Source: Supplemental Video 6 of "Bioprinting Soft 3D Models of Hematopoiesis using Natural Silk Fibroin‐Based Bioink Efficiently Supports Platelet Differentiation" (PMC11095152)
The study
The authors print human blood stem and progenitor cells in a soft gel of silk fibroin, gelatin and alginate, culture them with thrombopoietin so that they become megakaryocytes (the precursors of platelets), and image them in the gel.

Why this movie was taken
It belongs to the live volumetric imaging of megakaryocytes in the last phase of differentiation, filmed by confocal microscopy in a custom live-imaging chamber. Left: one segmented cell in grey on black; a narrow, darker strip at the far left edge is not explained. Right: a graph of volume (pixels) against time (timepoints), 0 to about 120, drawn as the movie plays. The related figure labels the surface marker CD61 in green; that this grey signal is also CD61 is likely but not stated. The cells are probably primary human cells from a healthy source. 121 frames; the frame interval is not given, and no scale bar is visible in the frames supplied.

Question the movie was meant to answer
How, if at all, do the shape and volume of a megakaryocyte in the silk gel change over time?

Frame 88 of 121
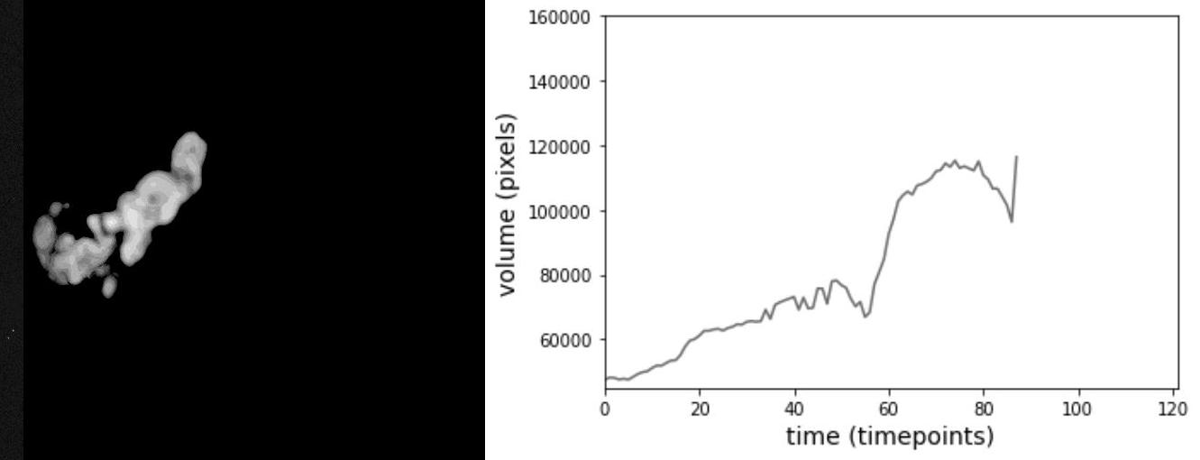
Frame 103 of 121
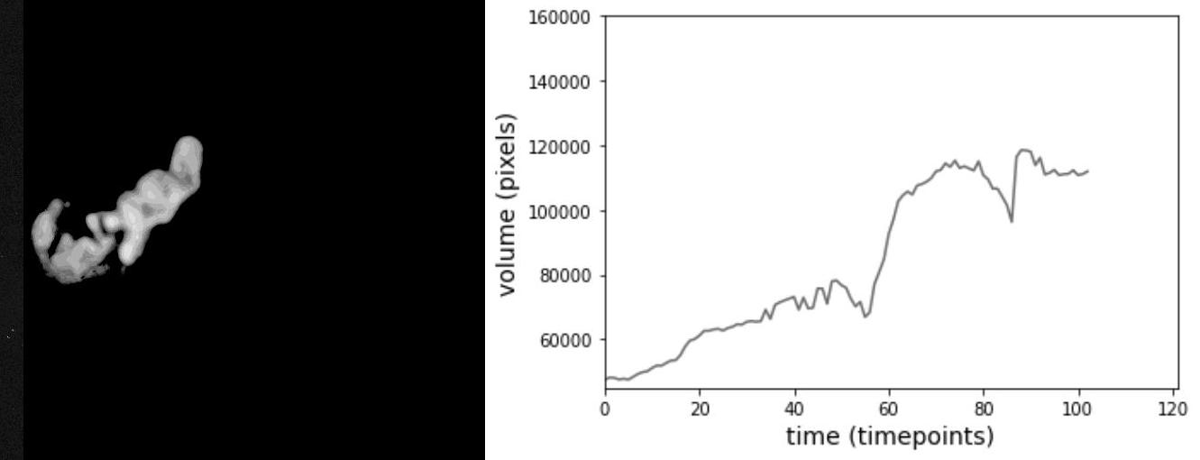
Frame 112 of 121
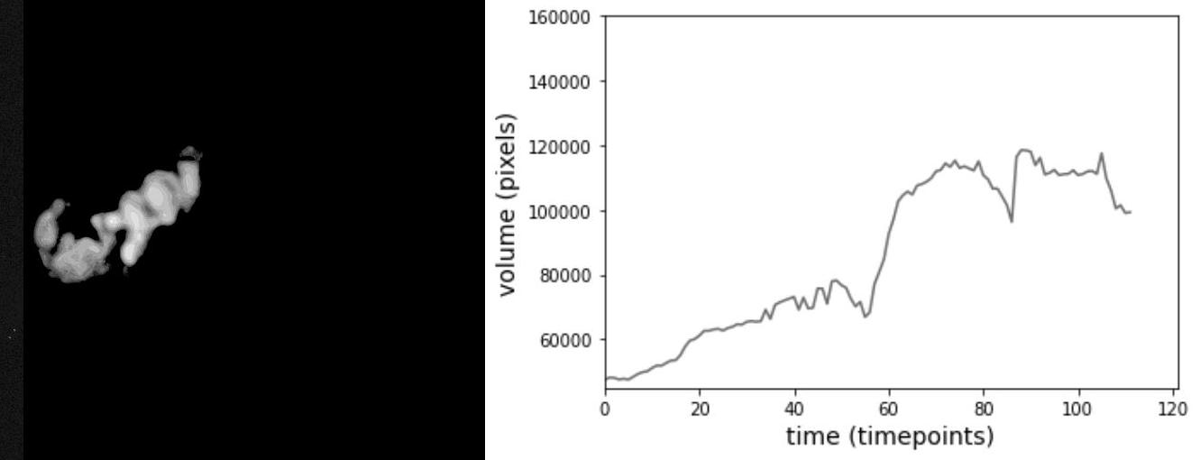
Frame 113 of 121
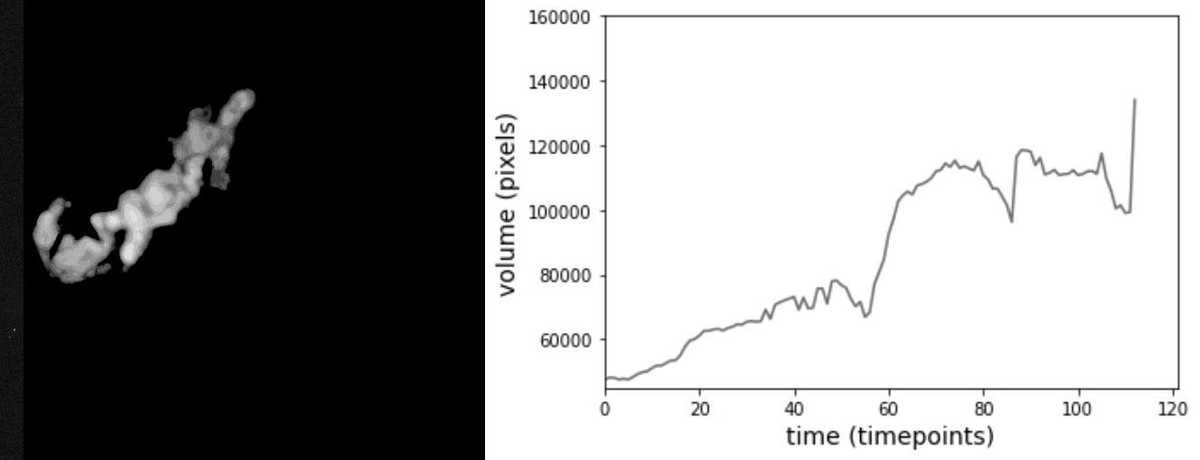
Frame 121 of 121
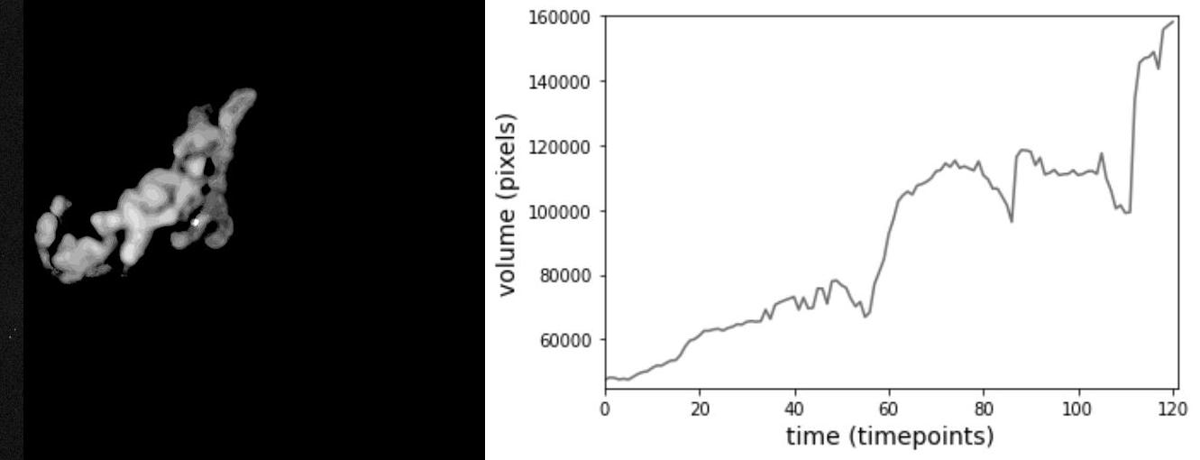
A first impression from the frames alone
A complete dim arbor joins in one timepoint and then becomes a closed mesh. After the opposite process shortens, a large knobbed arbor appears whole at frame 113, and a hooked piece nearby becomes linked by frame 119, leaving gaps enclosed by strands. It is dimmer than the body. It could be this cell's own long-standing proplatelet network recovered by the segmentation, or another megakaryocyte's processes touching or crossing it. Contact between networks of two cells would be the more unusual outcome. Measured volume rises from about 99,500 to 158,000 here, so the cell's final size depends on the answer.

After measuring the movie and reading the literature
Blood-cell arm shortens, then appears as a tree
In one platelet-forming cell, a blunt arm shortens and within two frames a large dim branched tree appears in its place; the paper's unmasked picture shows that the tree is real and was not there earlier, so it is most likely the cell's own growth rather than an old network or a neighbouring cell, but how fast it grew is not known.

The decisive test, raw volumes for frames 106-114, is not available, so what follows concerns one event in one cell. Late in this movie a megakaryocyte, the cell that makes platelets, shortens the blunt process at its upper-right pole and then bears a large dim branched tree there. In the mask, area in that region drops from 2,483 to 1,684 pixels between frames 106 and 109, then grows from 2,030 to 7,498 between 112 and 114. A faint cap above a straight-edged stump comes first, then trunk and tip, then a Y-shaped piece and a hook. The reader's event is real but takes two frames, not one. The 'closed mesh' is not shown: the number of enclosed gaps fluctuates with threshold and projection.

The useful control is in the paper. Figure 5d shows, by shape, the same cell mirrored and unmasked. Its fifth panel, resembling frames 81-84, shows only the plump process with dark gel around it; the sixth shows the tree in CD61 signal, rooted on the same corner, with no other cell body in view. This speaks against a long-standing network and against a neighbour. It leaves frames 85-112 open. The mask loses and regains pieces elsewhere, so delayed detection may explain some of the jump.

The other pole gives a partial precedent: processes shrink over frames 50-57 and return as knobbed branches by frame 64, with intermediates. But that loss is stepwise, and Figure 5d marks a released particle nearby, so it may be partly shedding. The late step is also about five times larger than any per-frame rise there. Loss of length precedes only about two of five outgrowths in this cell and not the one in Video 5, so no rule can be claimed.

I infer that the tree is the cell's own proplatelet arbor, about 75% likely; a detection delay as the main cause is about 15%, a long-standing network 3%, another cell 5%, drift 2%. Mechanism is untested.

The source displays the tree and reports plump pseudopodia, rising volume and branching, but plots a smooth volume curve without these dips and jumps. Protruding and retracting megakaryocyte extensions with growing surface are reported in mouse marrow (PMC6211653). What is left is one human example in silk gel, and a caution: the final volume, 158,400 against about 100,000 ten frames earlier, depends on how thin, dim branches are segmented.

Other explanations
(a) Own network recovered late by the mask. Long-standing (present by about frame 84): about 3%; unmasked panel 5 is dark there. Shorter delay, arbor already partly present in about frames 85-112 but excluded, as the main cause of the jump: about 15%. For: the mask drops and regains pieces (area 8,999 -> 8,306 -> 10,331 over frames 86-88; a fragment seen at 100 and 106 but not between; Y-piece lost after 117), and the straight edge at 112. Against: the shortened process at 109-111 has a rounded outline on a bright shaft (maximum about 180), while the mask accepts arbor at 60-70.
(b) Another megakaryocyte's processes touching or crossing: about 5%. For: sudden, dim, partly detached; cells lie within tens of microns of each other in another volume of this study. Against: no second body or approaching process in any of the unmasked panels, and the trunk stands where the stump was. A cell outside the imaged volume is not excluded; the two-label test has not been done.
(c) Drift or focus jump: about 2%. The far-pole tip stays at -96 to -95 px across frames 112-113; focus alone was not measured.

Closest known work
Nearest opened: PMC6211653 (passages). Intravital mouse imaging: megakaryocyte extensions protrude and retract over a 20-min movie, internal membrane fuses at the tip and surface area grows; the authors say extension/retraction dynamics resemble proplatelets in vitro. Same: retraction, re-extension, new surface at a protrusion. Differs: mouse, vessel lumen, no blunt-process-then-arbor sequence in the passages read. Left as new: one human example in a silk gel of shortening followed by an arbor, and the size of the volume step it gives.
PMC11095152 (source; opened): same cell and arbor shown; no shortening or step described in the passages read.
PMC5884538 (opened, passages): live 3D human marrow model, processes extend towards vessels; this sequence not described there.
PMC6202313 (opened, passages): static counts of proplatelet branching after APC loss.
PMC10572188 (abstract only): mouse embryonic platelet release by buds or proplatelets.
From memory, a lead only: classic in vitro films of pseudopodia that thin, bend, branch and retract.

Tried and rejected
Withdrawal before branching as a rule for this cell: narrowed, since it precedes only 2 of about 5 outgrowths and 0 of 1 in Video 5. Video 7 as an unmasked view: same mask. Video 5 as the raw field: different cells. First digitisation of the volume curve failed (wrong axes) and was redone; the repeat correlates with projected area and with summed grey at r = 0.98, which shows only that the three share one mask. Figure 5d's smooth curve as a log fit of this trace: 4.2-fold predicted rise from timepoint 10 to 120, 3.1-fold in the trace, about 2.2-fold read off the figure; not reproduced. Body brightness as a test of transfer: unchanged, uninformative. Search for fusion or contact between megakaryocyte proplatelets: nothing relevant in the titles and openings returned.

